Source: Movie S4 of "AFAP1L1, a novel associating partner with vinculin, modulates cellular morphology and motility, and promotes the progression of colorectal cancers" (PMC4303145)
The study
The authors measure AFAP1L1 (actin filament-associated protein 1-like 1) in colorectal tumours, and raise or lower its level in human colorectal cancer cell lines to test what it does in the cells and in xenografts.

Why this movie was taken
It is one of four matching time-lapse movies of RKO-derived cells on a flat substrate: parental RKO, LacZ (β-galactosidase) control, bulk AFAP1L1-transduced cells, and this one, A2, a single stable clone carrying the AFAP1L1 gene. RKO cells were chosen as an AFAP1L1-negative line. Cells were seeded on fibronectin-coated (10 µg/mL) 24-well plates, incubated 9 h, then imaged every 4 min for 6 h (90 frames). Single panel, transmitted light, greyscale; the paper calls its stills of these cells phase contrast. There is no fluorescent marker, printed clock or scale bar. Cells in random fields were tracked by hand, leaving out mitotic cells.

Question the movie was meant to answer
What shapes do cells of this AFAP1L1-expressing clone take on a flat substrate, and how, and how fast, do they move?

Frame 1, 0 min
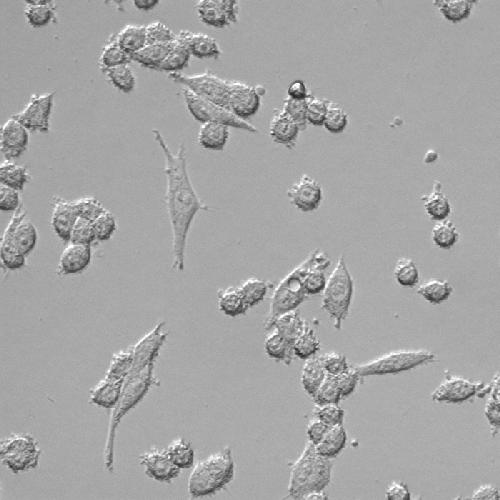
These are human colorectal cancer cells of one RKO clone carrying AFAP1L1, about nine hours after seeding on fibronectin. On such a substrate, cells generally grip through integrins, extend the front by actin polymerisation, and use myosin contraction to pull the body and rear forward. AFAP1L1 belongs to a family of actin-filament-associated adaptor proteins, so it could plausibly alter protrusion, adhesion or contractility. The movie tests what shapes and movement accompany its expression, which must be judged against the parental and LacZ movies.

The population is attached but far from uniform. Some cells are polarised spindles: the isolated cell in the close-up is thin enough to show its nucleus, and it draws out into long, narrow processes at opposite ends plus a fine lateral one. Others remain compact, thick and rounded, their surfaces studded with small blebs or short spikes, and many sit in contact clusters. Because all descend from one clone, this mixture probably reflects differences in spreading, cell-cycle stage or expression level rather than different transgene insertions. A spindle shape suggests anchorage and tension along one axis, but a single frame cannot tell which end leads, whether the tapered processes are advancing or retracting, or how fast anything moves.

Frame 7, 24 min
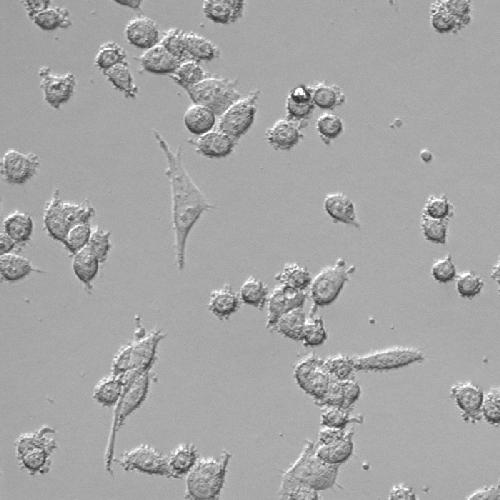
Individual cells of the clone are remodelling their shape within minutes, and mobility differs sharply between forms. In the upper cluster, a tapered cell withdrew its point mostly between 4 and 12 min and became a smooth sphere, while its formerly round neighbour lengthened. This probably reflects adhesion release plus actomyosin contraction, though mitotic entry could also explain the sphere. Beside the vacuolated cell, another tapered cell fanned into a broad sheet, then contracted by 24 min, leaving a thin tail and end blebs.

The lone spiky cell, by contrast, travelled about one cell diameter and became teardrop-shaped, its narrow point shifting direction, so its polarity looks unstable. The most elongated spindles hardly moved: their ends stayed put, suggesting strong anchorage at both poles that balances tension rather than driving travel.

This corrects my first note: stable expression differences alone cannot explain the shape mixture, since single cells switch form too quickly. Whether AFAP1L1 promotes this needs the control movies.

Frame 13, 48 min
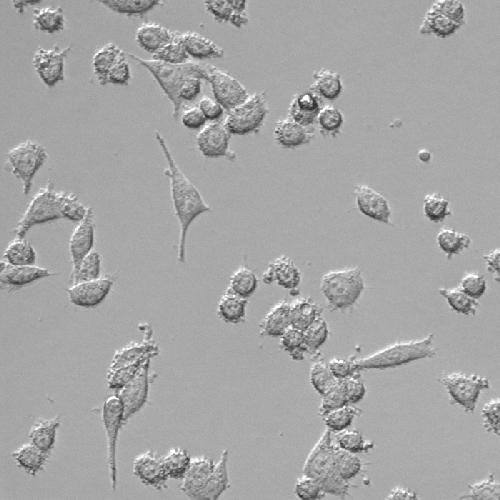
One cell of the clone has divided: the smooth sphere in the upper cluster, single but slightly angular at 28 min, is two small, smooth daughters by 32 min, about 20 min after it rounded. This settles my 24 min note: the sphere was mitotic rounding, not a migratory contraction.

Other shape changes are not mitotic. The bleb-tipped cell beside the middle cluster lost its tail by about 28–32 min, then flattened into a thin sheet with fine spikes, exposing its nucleus, yet travelled little; tail release probably let protrusion and new adhesions spread it in place. The lone teardrop cell kept travelling, another cell length or so. Its trailing-looking point lay on the side it moved toward, so a taper does not reliably mark the rear.

The spindle joined to the lower cluster forked and widened its free end from 32–36 min while its base stayed put, suggesting renewed protrusion. The large isolated spindle kept its three anchor points as its body narrowed, consistent with sustained tension.

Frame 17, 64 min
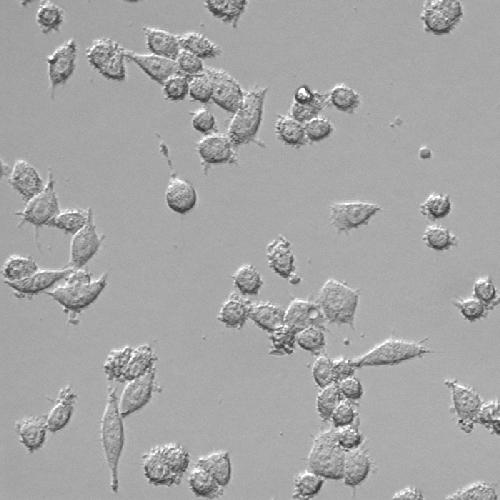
The clone's most stable-looking spindle dismantled its shape in about 16 min, probably entering mitosis. The large isolated cell lost its side point by 52 min, then drew in its lower process to a knob by 60 min, ending as a smooth sphere on a thin, beaded upper strand. Adhesion loss with cortical contraction would round it in place; non-mitotic retraction remains possible until it divides. The narrowing I read as sustained tension at 48 min was therefore probably early rounding.

The club-shaped cell in the lower-left group did the reverse: its lower tip held while its bulbous body lengthened into a two-ended spindle, so spindles can form without much travel.

The lone motile cell turned back. It stopped near 52 min, then retraced about half a cell length toward its starting side, spreading a spiky, broad edge on that new leading side with its taper behind. Its polarity is therefore reversible within minutes, and now looks more conventional than before. The new daughters separated, and the flattened cell met the middle cluster by 64 min, suggesting that contacts form as cells move.

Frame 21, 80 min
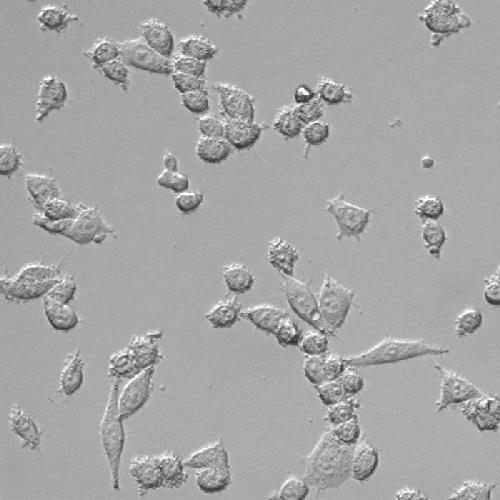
The cell that dismantled its spindle was indeed entering mitosis, which rules out the non-mitotic retraction I left open at 64 min. It furrows by 72 min and is two daughters by 76 min, lying roughly in line with its old upper process. Retained adhesions may have guided that axis, as in other adherent cells. The upper daughter's beaded process then shortens and thickens into a knob, suggesting that it is reabsorbed or refilled as the cell respreads.

Elsewhere, contractility is pulling contacts apart. In the left-hand chain, one cell lets go of the lower group by 76 min and rounds up with blebs; its neighbour withdraws its own bridging process by 80 min, leaving two compact clusters. The upper cluster also splits once a large spread cell contracts at 72 min. Cell contacts are therefore easily reversed.

The lone motile cell stalls, trading its taper for several points, so its conventional polarity was brief. The spindle on the lower cluster extends its free tip while its body barely moves: elongation again without travel.

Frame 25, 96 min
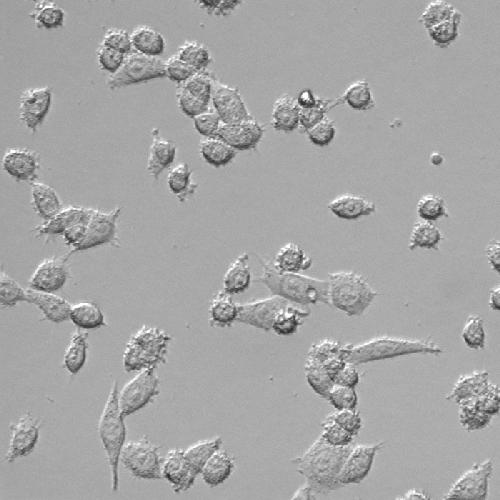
Release at one end is now driving rapid respreading. The vacuolated cell joining the middle and lower clusters thins to a trailing strand at 84 min and loses it by 88 min, separating the clusters. It briefly compacts, then spreads a broad sheet toward the opposite side by 96 min, while its flattened neighbour widens into a disc but stays linked to it. Loss of rear adhesion probably frees membrane and actin for protrusion elsewhere.

The new daughters are exiting mitosis: the upper one's knob is gone by 84 min, supporting reabsorption, and both turn from smooth to spiky as they respread and separate.

Spindle shape remains transient in some cells. The lone motile cell draws its several points into a two-ended spindle by 92 min, then shortens with little net travel. A left-hand cell elongates by 84 min, shortens after 88 min and touches the group above. The lower-cluster spindle, however, keeps its axis while its side spikes come and go; the earlier tip extension did not continue.

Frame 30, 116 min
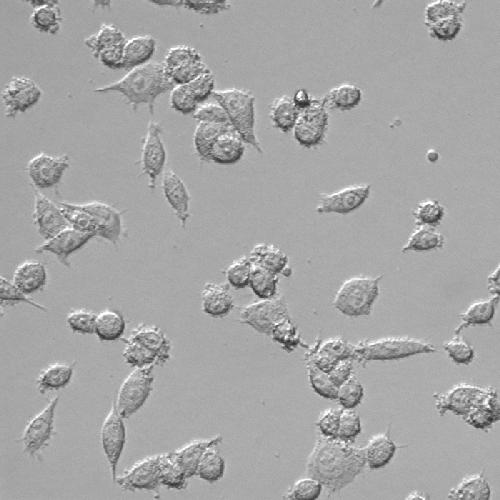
Detachment is now pulling cells into their remaining contacts. The vacuolated cell stretches to a narrow link with its disc-shaped neighbour at 100 min, loses it by 104 min, and shortens toward its spread end, packing against two cells there. The neighbour stays flat and nearly in place, so it was not the main mover. Actomyosin recoil against the better-anchored side probably does this. This time release leads to compaction, so it does not reliably trigger respreading, as I suggested at 96 min. The left-hand chain repeats the pattern: its bridging cell breaks free by 108 min and contracts against its neighbour by 112 min.

New contacts are also brief. An upper-cluster cell reaches the adjacent cluster at 104 min, then withdraws by 108 min and presses against a clustermate.

The lone motile cell goes from spindle to polygon, then teardrop, then spindle again with little net travel. The two daughters of the large isolated spindle, still below the upper cluster, lengthen into spindles themselves, the upper one first, about 40 min after they separated.

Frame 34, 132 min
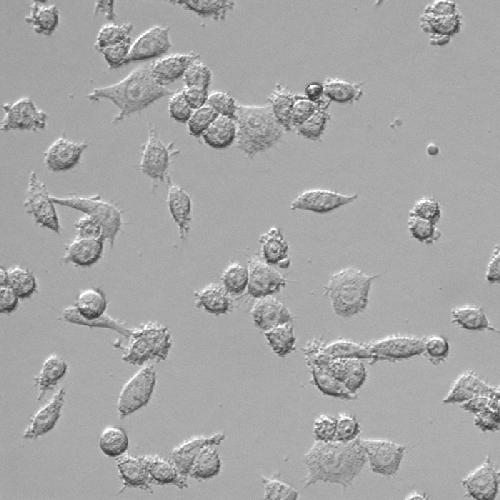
Loss of anchorage is rounding one spindle while other cells respread. The lower-left spindle collapses into a smooth sphere between 116 and 120 min, leaving a thin thread toward the group below, and is still round at 132 min. Its smooth surface suggests mitotic rounding, but so abrupt a collapse also fits adhesion failure with elastic and actomyosin recoil; only division would settle it.

Release has a different outcome in the upper cluster: the tapered cell draws in its point by 124 min, then fans into a thin sheet that bridges to the adjacent cluster. Near the left-hand chain, a compact cell elongates past its smooth neighbour, a sphere since about 116 min, and extends a process to the spiky cluster by about 128 min, while that neighbour stays round.

The daughters' spindles were temporary: both shorten by 128 min, the upper becoming broad and spiky, the lower partly re-elongating. The lone motile cell passes through a teardrop to a two-ended spindle while shifting about half a cell length, back toward where it started.

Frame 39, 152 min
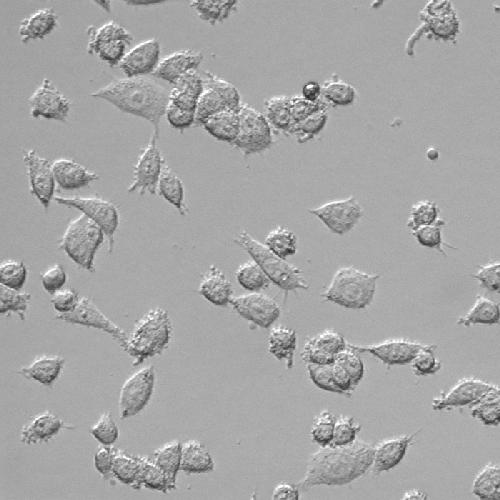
Two rounded cells of the clone have now divided, which settles the question left open at 132 min: the lower-left spindle's abrupt collapse was mitotic rounding. That sphere splits by 140 min, about 20 min after rounding. By 152 min one daughter tapers while the other settles against the chain below. The smooth neighbour in the left-hand chain, spherical since about 116 min, stays round through 148 min and is two daughters by 152 min, about 36 min after rounding, so the time spent round varies widely. Much of the clone's spindle-to-sphere switching is therefore cell cycle, not migration.

Interphase cells keep remodelling. A middle-cluster cell lengthens past its neighbours into a spindle, and the thin sheet in the upper cluster contracts and thickens, drawing back from the adjacent cluster.

Contacts break and re-form: the spindle beside the lower cluster separates by 140 min, then reaches back with a fine process by 152 min. The upper daughter extends a point to the large flat cell, and the link narrows to a thread, probably under tension.

The lone motile cell reverses again, broadening from spindle to polygon with a trailing point and shifting about a third of its length.

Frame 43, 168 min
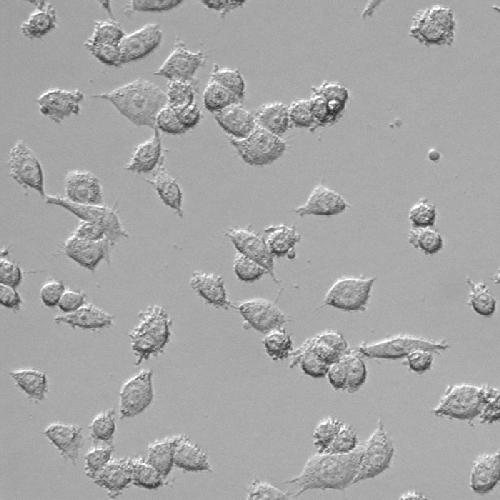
Contraction is outpacing extension in this clone: cells reach out over several minutes, then recoil within one or two frames. The middle-cluster spindle lengthens until its end nearly meets the disc-shaped cell at 160 min, then shortens sharply by 164 min, mostly by withdrawing that end. Adhesion failure under actomyosin tension probably explains it, though contact-triggered retraction is possible. The disc then draws into a pointed shape. In the left-hand chain, the elongated cell loses its link to the spiky cluster, fans out by 160 min, then shortens into a small spindle.

The upper cluster is rearranging. One cell spreads a thin, spike-fringed sheet by 160–164 min and partly narrows it by 168 min, while its group joins the adjacent cluster and separates from cells beside the large flat cell. The upper daughter loses that flat cell by 156 min, then touches it again.

The lower-left daughters turn spiky as they leave mitosis; the left-hand pair remain smooth and round. The lone cell cycles through oval, spindle and teardrop while going back over the ground it has just covered, so its shape cycles bring almost no net migration.

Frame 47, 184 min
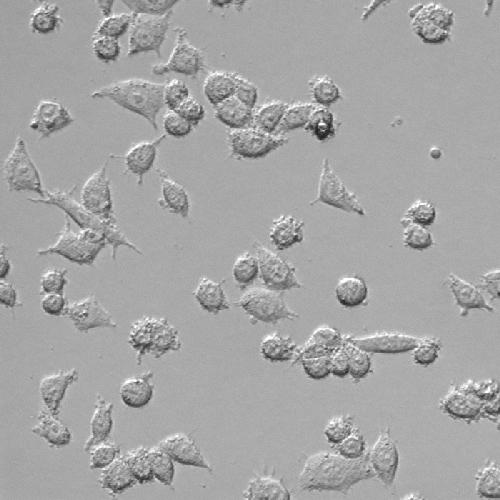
Two more cells of the clone have given up their anchorage and rounded, probably to divide. The isolated pointed cell right of the middle cluster still holds its tips at 172 min but is a smooth sphere by 176 min. The lower-left spindle loses its lower point and follows by 184 min, keeping a short upper remnant. Neither has divided, so mitosis remains an inference.

Elsewhere, interphase cells are cycling between contraction and spreading. The middle-cluster spindle compacts by 176 min, then flattens and regains points by 184 min. Its spiky neighbour pushes out a blebbed process on the side away from the cluster and is detached by 176–180 min, with the process withdrawn, suggesting that protrusion and traction helped break the contact. The cells left of centre instead extend several tapered processes while staying together. The lone motile cell draws out three points and becomes a triangle, moving less than half its length.

In the left-hand daughter pair, one cell turns spiky and the other stays smoother, so mitotic exit is uneven. The spiky cluster beside them, a tight pile of overlapping cells since early in the movie, widens into two lobes by 180 min, more likely by its cells sliding apart than by division, since none rounds up first.

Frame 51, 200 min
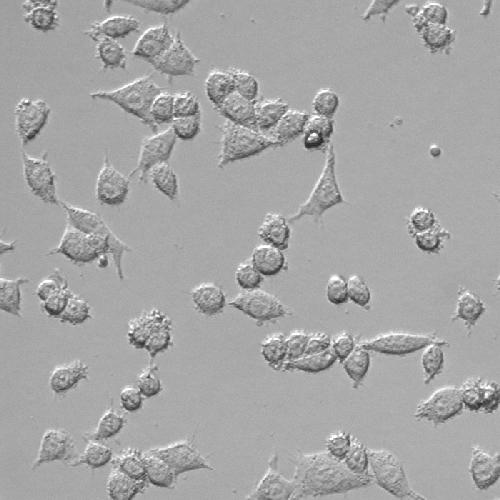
Both spheres I left open at 184 min were mitotic. The one right of the middle cluster is two daughters by 196 min, about 20 min after rounding, and the lower-left one divides by 200 min. The lower-left daughters lie roughly along the retained upper process, again suggesting that adhesion remnants may guide the division axis.

The lone motile cell, now triangular, reorients by exchanging anchors. Its upper process reaches the cells at the end of the upper cluster by about 192–196 min, so it is no longer alone, while its lower-right process shortens; a lower-left process then grows, reaching the spiky cell by 200 min. The cell body shifts only modestly, so protrusion and traction mainly turn its axis. After 192 min of constant reshaping it lies only about one cell diameter from where it began.

The pointed cell in the middle cluster briefly extends toward that same spiky cell at 188 min, then draws in and becomes a smooth sphere by 200 min, possibly another mitotic entry. In the left-hand chain, the elongated cell recoils against the daughter pair between 192 and 196 min, repeating slow extension and fast contraction.

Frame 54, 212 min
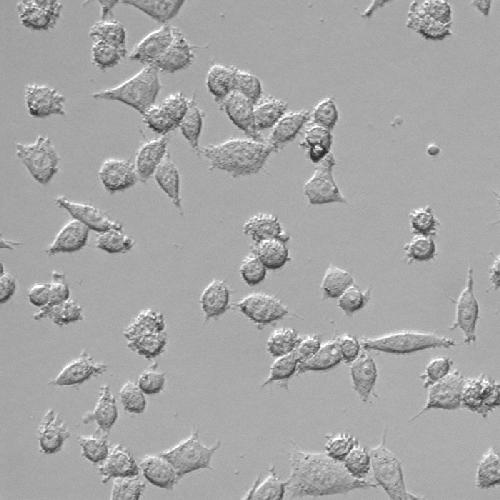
The lone motile cell is losing the anchor it had just gained. Its lower-left process separates from the spiky cell by 208 min and is withdrawn by 212 min, leaving a compact, broad cell. Its upper attachment holds and shortens while the cell at the end of the upper cluster, which carries a dark refractile body (probably debris or a dead cell), shifts toward it, so contraction is probably pulling on the neighbour as well as drawing in the process. The reorientation I described at 200 min was therefore brief.

A different contact forms by reaching from both sides: a rounded cell in the neighbouring four-cell group tapers into a spindle, while the upper cluster's triangular cell fans out a spiky edge, and they meet by 212 min. In the group left of centre, a long process persists to 208 min, then its cell recoils into a small, blebbed form within one frame.

The daughters right of the middle cluster respread quickly but unevenly: one flattens into a polygon while the other stays compact and spiky. The middle-cluster sphere remains undivided, so its mitosis is still unproven.

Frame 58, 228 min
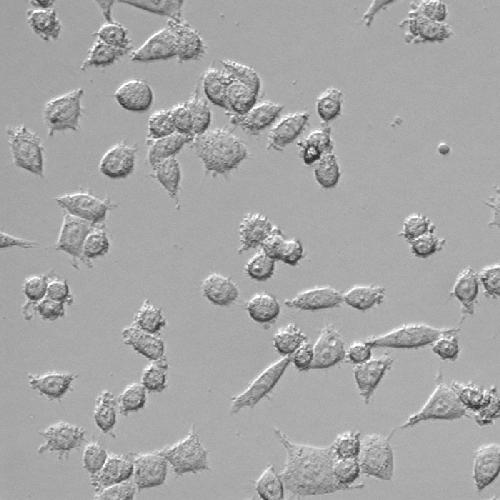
The middle-cluster sphere was mitotic: it stays round through 224 min and is two small daughters by 228 min, answering my 212 min question. The next wave may be starting: the upper cluster's large triangular cell frees its inner end by 220 min, draws in its long point and is nearly spherical by 228 min, while a tapered cell below the middle cluster rounds by 220–224 min. Neither has divided.

Interphase cells are meanwhile swapping anchors. The small rounded cell on the right-hand flat cell touches the long spindle's tip at 216 min, then leaves its old partner by 220 min and stays with the spindle. The isolated right-hand spindle collapses toward a neighbour between 216 and 220 min, then regrows a lower process by 228 min. The large flat cell loses its far end by 220 min, shortens toward its cluster and respreads as a spiky disc, probably through recoil followed by renewed protrusion.

The daughters right of the middle cluster elongate end to end, joined by a narrow contact, so paired traction may shape them.

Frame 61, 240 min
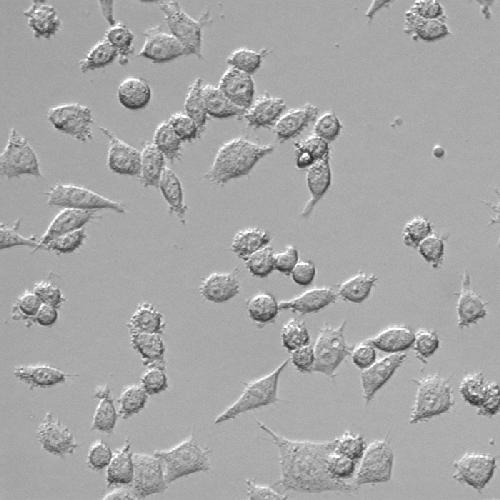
Breaking a contact lets one cell repolarise while its partner recoils. The large spiky disc is joined to the upper cluster by a narrow link at 232 min and free by 236 min, when it becomes a compact polygon. By 240 min it is an elongated cell with a long point toward the group carrying the dark body. Its former partner shortens the other way and meets a rounded cell. Adhesion release with actomyosin recoil, followed by protrusion, probably explains both.

The long right-hand spindle shortens to an oval and its small attached partner moves with it, suggesting that the contact transmits the pull. In the upper cluster, a cell wrapped around two others compacts at one end by 236 min, opening the group into a chain.

The formerly lone motile cell, now the lowest member of the dark-body group, grows a tail past its old edge between 236 and 240 min, so extension is not always slow, as I had implied. The two rounded cells remain spherical and undivided, so their mitosis is still unproven.

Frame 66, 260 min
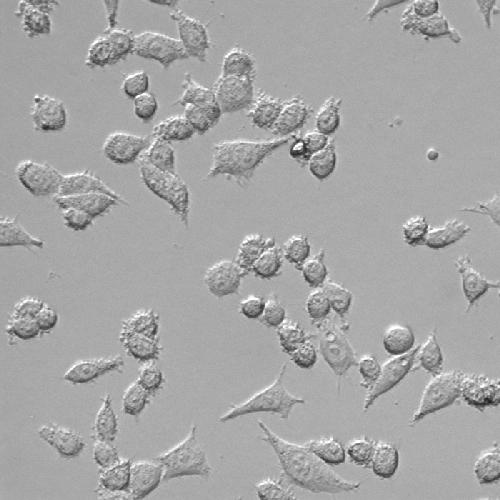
Both rounded cells left open at 240 min were mitotic: the sphere left of the upper cluster furrows by 248 min and is two daughters by 252 min, when the one below the middle cluster has also become two. The spindle touching that second cell loses its end contact and recoils against its partner by 252 min, probably because the dividing cell held it poorly. The right-hand oval rounds into a smooth sphere by 252 min, perhaps entering mitosis, but has not divided.

The largest flat cell, at the bottom, becomes a spindle by 256–260 min: its far edge withdraws while its upper point stays anchored, and its neighbours end up alongside. Spindles can therefore form by retracting a sheet as well as by extending tips, probably through actomyosin contraction between surviving adhesions.

The free polygonal cell's point reaches the dark-body group by about 256–260 min, while its opposite side stays broad and spiky. The formerly lone motile cell withdraws its tail between 248 and 252 min and rounds up against that group, so that quick extension was temporary.

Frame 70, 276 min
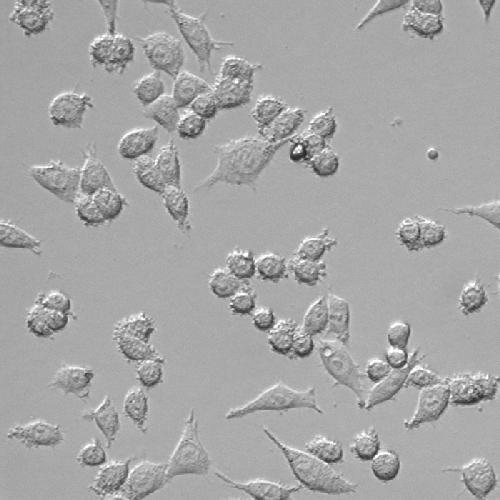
The right-hand sphere left open at 260 min was mitotic: it stays round through 264 min, is slightly oval at 268 min, and is two stacked daughters by 272 min, about 20 min after rounding. The daughters left of the upper cluster are finishing mitotic exit: they flatten until their nuclei show and join that cluster by 276 min.

The isolated three-pointed cell at the right collapses between 264 and 272 min, first losing its upper point. It ends spiky rather than smooth, so adhesion loss with actomyosin recoil is more likely than mitosis. Meanwhile, the thin vacuole-bearing cell below the middle cluster draws into a spindle whose lower process meets the neighbouring spindle's tip by 272 min. The tapered cell on that spindle's other side drops its upper point, briefly compacts, then stretches to a new partner.

The cell anchored to the dark-body group keeps its point while its body flattens and a fine process grows on the opposite side, so spreading can proceed without release.

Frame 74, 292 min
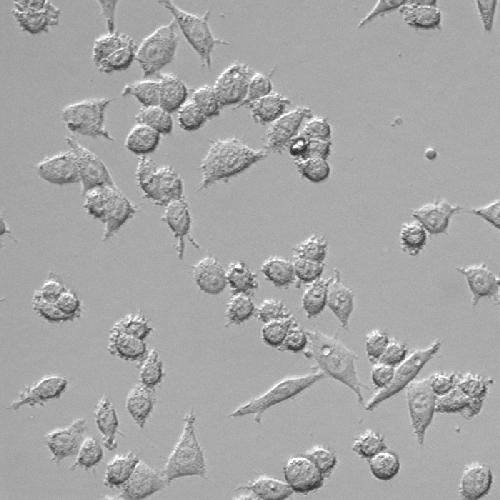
The clone's large bottom spindle is giving up both anchors and rounding, probably to enter mitosis. Its lower end draws in by 284 min, the long upper point follows by 288 min, and at 292 min it is nearly spherical against its neighbour, still undivided. The sheet retraction I described at 260 min may therefore have been early rounding rather than spindle formation.

The isolated right-hand cell that collapsed by 272 min respreads into a star by 288 min, supporting adhesion loss over mitosis. Nearby, one of a compact pair spreads into a polygon and reaches the adjacent spindle while its partner stays round. The stacked daughters turn spiky as they leave mitosis.

The three-pointed cell left of the vacuole-bearing cell contacts it by about 284 min, sends a fine thread to the cluster above by 288 min, then loses it and narrows into a spindle, probably by contracting between its remaining anchors. The cell tethered to the dark-body group keeps its point, but its body thickens, so that spreading was temporary.

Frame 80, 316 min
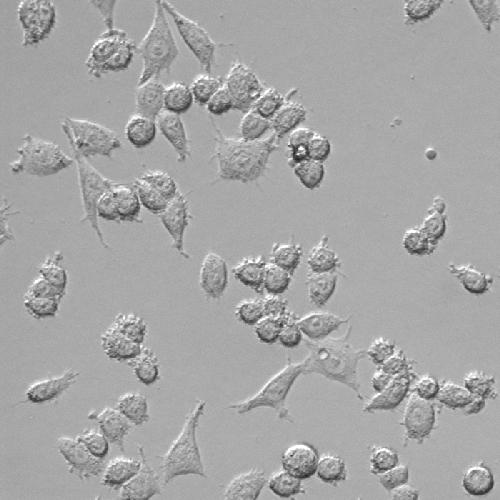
Release of one contact is again followed by spreading toward another. The cell tethered to the dark-body group frees its point by 296–300 min and becomes a spiky polygon. It then points back toward the upper cluster by 308 min, meets it by 312 min and ends as a broad sheet edged with fine spikes. Renewed actin protrusion and adhesion probably drive this; the cell's net travel is modest.

The lower cell of the central-left column reaches the oval cell by 296 min, loses it by 304 min, stretches into a spindle, then shortens sharply by 312 min. A neighbouring-group cell extends a straight process toward it at 300 min and withdraws it within a frame; the two groups merge only as their cells compact together.

A smooth sphere near the bottom has become two daughters by about 300 min, while the large sphere left open at 292 min is still undivided after 24 min. Three more cells are rounding, probably for mitosis: one left of the upper cluster is round by 296–300 min with its nucleus still outlined until about 312 min, its neighbour is nearly spherical by 316 min, and one at the lower right is round by about 308 min.

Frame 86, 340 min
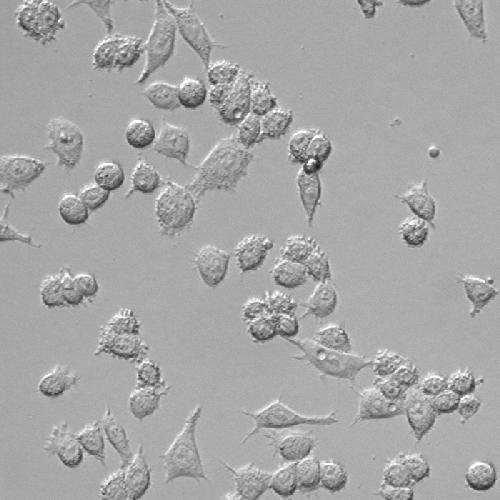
Mitosis explains the sphere I left open at 316 min: it is still single at 320 min and two daughters by 324 min, roughly 30 min after rounding. One daughter has flattened into an oval by 340 min. The long left-hand spindle frees its upper point by 328 min, shortens and becomes smooth and round by 340 min, possibly entering mitosis. The two dark spheres left of the upper cluster remain undivided, as does the lower-right one.

Interphase cells are exchanging anchors. The spiky sheet keeps its upper-cluster contact while stretching across the gap by 336–340 min to a disc, which formed when two neighbouring cells slid over each other at 328–332 min; protrusion therefore works without rear release. The spindle beside the vacuole-bearing cell does the opposite: it loses that contact by 320 min, contracts, then extends along a new axis, probably using surviving adhesions at its other end. The isolated right-hand cell lengthens until 332 min, then recoils within one frame, again suggesting that tension exceeded adhesion.

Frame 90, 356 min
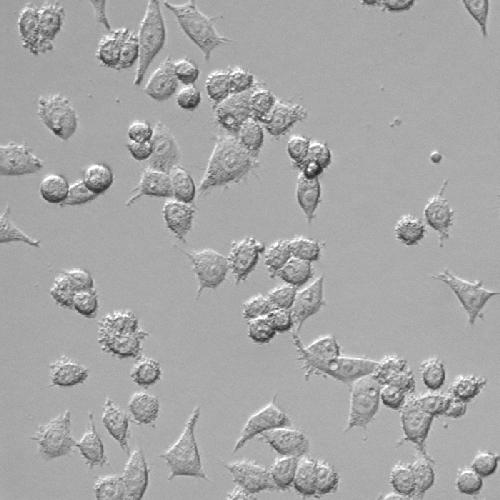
Mitosis explains the three spheres left undivided at 340 min. The lower-right one divides by 344 min, and the one beside the upper cluster's flat oval neighbour by 352 min, each roughly 36 min after rounding. The lower of the two dark spheres cleaves only by 356 min, nearly an hour after it first rounded but about 36 min after its nuclear outline disappeared, so some cells round well before they commit to mitosis. The two smooth spheres in the left-hand trio remain undivided.

The spiky sheet's bridge was temporary: it thins to a narrow point and is apparently free by 356 min, leaving a straight edge that suggests tension. The two overlapping cells that made up its disc-shaped partner slide apart again between 348 and 356 min, without rounding or division.

The three-pointed bottom spindle lengthens until 348 min, then loses its far process and recoils against its neighbour by 352 min. The isolated right-hand cell instead regrows long points, so recoil resets its shape without ending protrusion. Remodelling still exceeds net travel in most cells: the once-lone motile cell, a short spindle hanging from the dark-body group, ends within a fraction of a cell diameter of where it stood at 0 min.

